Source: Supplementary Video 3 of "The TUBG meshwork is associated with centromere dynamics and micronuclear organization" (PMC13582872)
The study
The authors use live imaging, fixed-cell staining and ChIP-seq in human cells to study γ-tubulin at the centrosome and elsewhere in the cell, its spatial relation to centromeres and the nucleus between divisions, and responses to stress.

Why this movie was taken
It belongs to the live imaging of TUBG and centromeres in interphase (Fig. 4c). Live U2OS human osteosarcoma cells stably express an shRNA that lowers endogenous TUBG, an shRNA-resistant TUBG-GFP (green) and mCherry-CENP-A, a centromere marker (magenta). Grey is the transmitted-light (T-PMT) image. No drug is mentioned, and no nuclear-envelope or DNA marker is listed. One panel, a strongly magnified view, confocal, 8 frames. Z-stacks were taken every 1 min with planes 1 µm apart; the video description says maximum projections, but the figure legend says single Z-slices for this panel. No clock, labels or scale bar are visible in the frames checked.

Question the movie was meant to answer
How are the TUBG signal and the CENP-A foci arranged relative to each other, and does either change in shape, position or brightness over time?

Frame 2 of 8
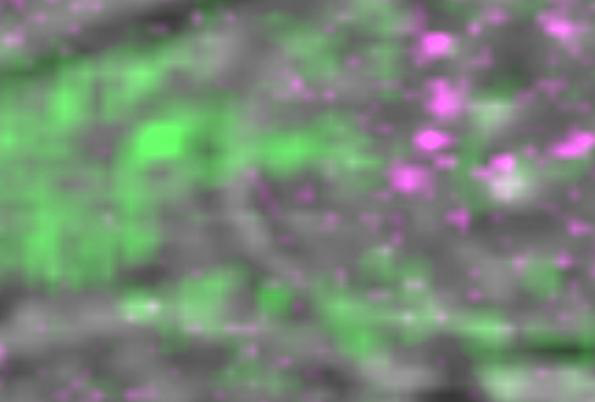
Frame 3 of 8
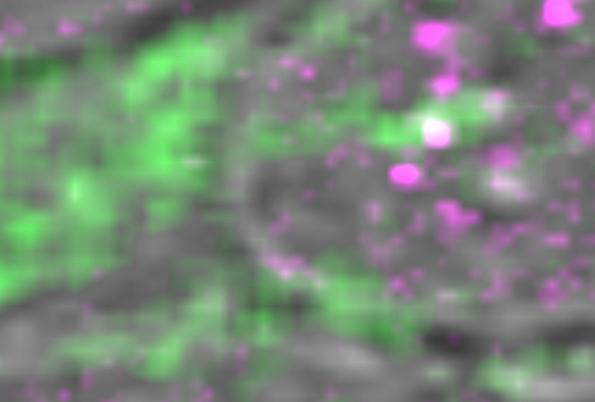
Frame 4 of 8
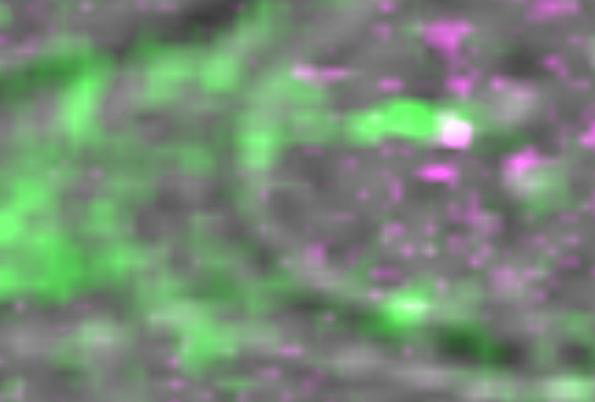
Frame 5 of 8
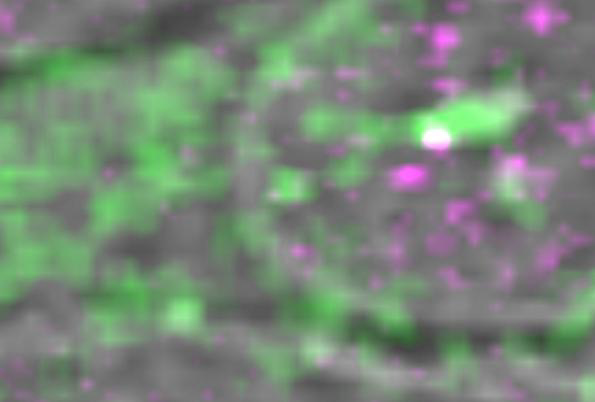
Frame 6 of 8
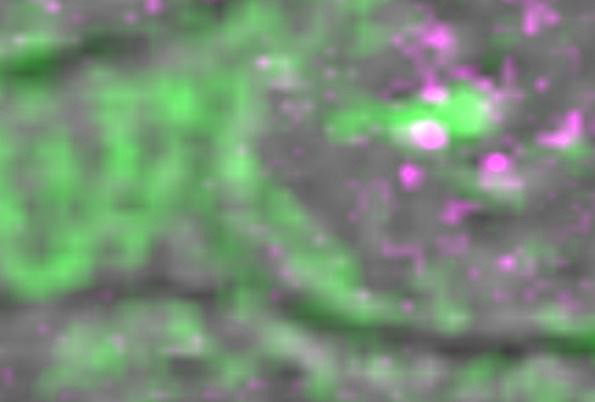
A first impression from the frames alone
TUBG's brightest mass goes in and comes back along one track, ending nearly where it began. Read as a position series, the brightest TUBG on this line starts near the border (frame 2), lies just before or over the centromere (frames 3-4), lies beyond it (frames 5-6), is back on the border side (frame 7), and is again a short bar near the border (frame 8). The last bar lies at nearly the same depth inside the outline as the first strand. The border and centromeres shift much less, and in frame 5 in the opposite direction. The notes favour a strand whose content or tilt varies. A single TUBG-rich packet shuttling along a lasting, mostly unlabelled track (an envelope fold, a fibre or a chromatin-poor channel) would also give this series, and one excursion in about 6 min would be an unusual behaviour for nuclear-associated TUBG. A tilting fibre or sampling at different depths could mimic it.

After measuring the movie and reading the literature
Nuclear γ-tubulin strand brightens unevenly, not a shuttle
In one cell, a γ-tubulin streak over or inside the nucleus that looked like a packet travelling in and back was labelled along most of its length in all five frames in which it was long, so it is better read as a short-lived strand whose brightest part changes, with its cause untested.

This is one event in one cell. The decisive tests (raw 3D stacks, faster sampling, bleaching, an envelope marker) cannot be run on this movie.

The first reader saw the brightest γ-tubulin move from the nuclear border past a centromere and back. After registration on CENP-A foci, the brightest point with red subtracted does this: -135, -46, -37, +6, -25, -67, -124 px in frames 2-8, in 16 of 18 settings. With green alone the order appears in 0 of 18 settings. Red subtraction hides green at the centromere, and the brightest frames are clipped. The observation is therefore partly confirmed and fragile.

The interpretation as a packet on a mostly unlabelled track is not supported. In 5 of 5 frames (3-7) the line is labelled along 86-100% of its length, against at most 33% in five control bands in those frames. Frame 7 shows three peaks at once, one of them overlapping a lasting pale spot. A full-length strand was one of the reader's own conditions for refutation.

Some measurements went against my reading. The total signal in frames 3-7 varies only 1.9-fold, less than the 2.8-fold of the centrosome body in movie 1 under a similar rule, so total signal does not exclude a single body. The size relative to CENP-A foci overlaps that of the centrosome, so a centrosome passing over the nucleus stays possible, although a bright cytoplasmic spot coexists with the strand in frame 3. The track pattern is less persistent than the nucleus below it.

What is seen is a beaded strand present for about five frames, whose inner part is gone in frame 8 while the centromere is still bright. Why it goes is untested. Loss in place and tilt out of plane look alike, and the legend says single Z-slices where the video description says projections. Supplementary Fig. 3a shows a TUBG spot leaving and re-entering a slice within minutes.

None of five other movies showed the behaviour in sampled frames, and none is a replicate. The source paper describes this movie as γ-tubule formation from the nuclear envelope with transient centromere association; Fig. 4 itself could not be opened. The nearest earlier paper opened reports transient γ-tubules near the nuclear envelope. What is left as new is a small detail: changing label along one strand, and loss of its inner part within one frame.

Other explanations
1) One packet shuttling along a mostly unlabelled track: for, the one-peak order in 16 of 18 green-minus-red settings; total in frames 3-7 varies only 1.9-fold, which one body allows; against, the track is labelled in 5 of 5 frames, three peaks coexist in frame 7, and 0 of 18 green-only settings give the order. About 0.08.
2) Centrosome or its matrix over or under the nucleus: for, movies 1 and 2 show such bodies among centromeres; relative to CENP-A foci its size overlaps the strand (movie 1 mostly 26-54 px long against foci of 11-13 px; here 85-173 px against 22-32 px), so size does not exclude it, correcting my first draft; the large bright cytoplasmic spot of frames 1-3 has no equal near the border in frames 5-8. Against, that spot and the nuclear strand coexist in frame 3, and coverage of the whole line is more than one compact body gives. About 0.2.
3) Noise or wrong linking between frames: the strand exceeds the control bands, so noise alone is rejected, but cytoplasmic green is nearly uncorrelated between frames, so linking at 1 min is weak. About 0.07.
An envelope fold or cytoplasmic channel is a possible location for the strand, compatible with the above; untestable without an envelope marker.

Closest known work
Nearest: PMC13582872 (source, opened), same movie, strand formation and transient centromere association. PMC8219688 (opened): same laboratory, U2OS with GFP-γ-tubulin, γ-tubules formed transiently in the cytosol near the pericentriolar matrix and/or nuclear envelope, and γ-strings to nuclear bodies; 5 min intervals, no CENP-A. Left as new: only the uneven, changing label along one strand and the loss of its inner part within one frame, in one cell. PMC12174318 (opened): microtubule-related envelope invaginations in PARP-inhibited mouse cells; similar geometry, different label. PMC7690915 (opened): review, no packet transport in the passages read. PMC5945921, PMC6123723, PMC6468392: search listing only.

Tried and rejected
My first draft used a band maximum of raw green above 160 without a matching control for coverage; rerun on five control bands and with red subtracted, the claim held. My argument that the total excludes one body failed (1.9-fold within frames 3-7 against 2.8-fold in movie 1). My size argument against a centrosome failed, since the ratios overlap. Green-minus-red correlations were affected by static CENP-A foci, so raw green was rerun; the nucleus below is more persistent than the track. Control bands are not empty: maxima reach G 214 in frame 2, close to the track's 223. Image sharpness was too smooth to judge focus. The first script failed and Fig. 4 could not be opened. No scale bar, so lengths are in pixels. Searches gave no report of a shuttling packet in the titles and openings returned; a limited search.

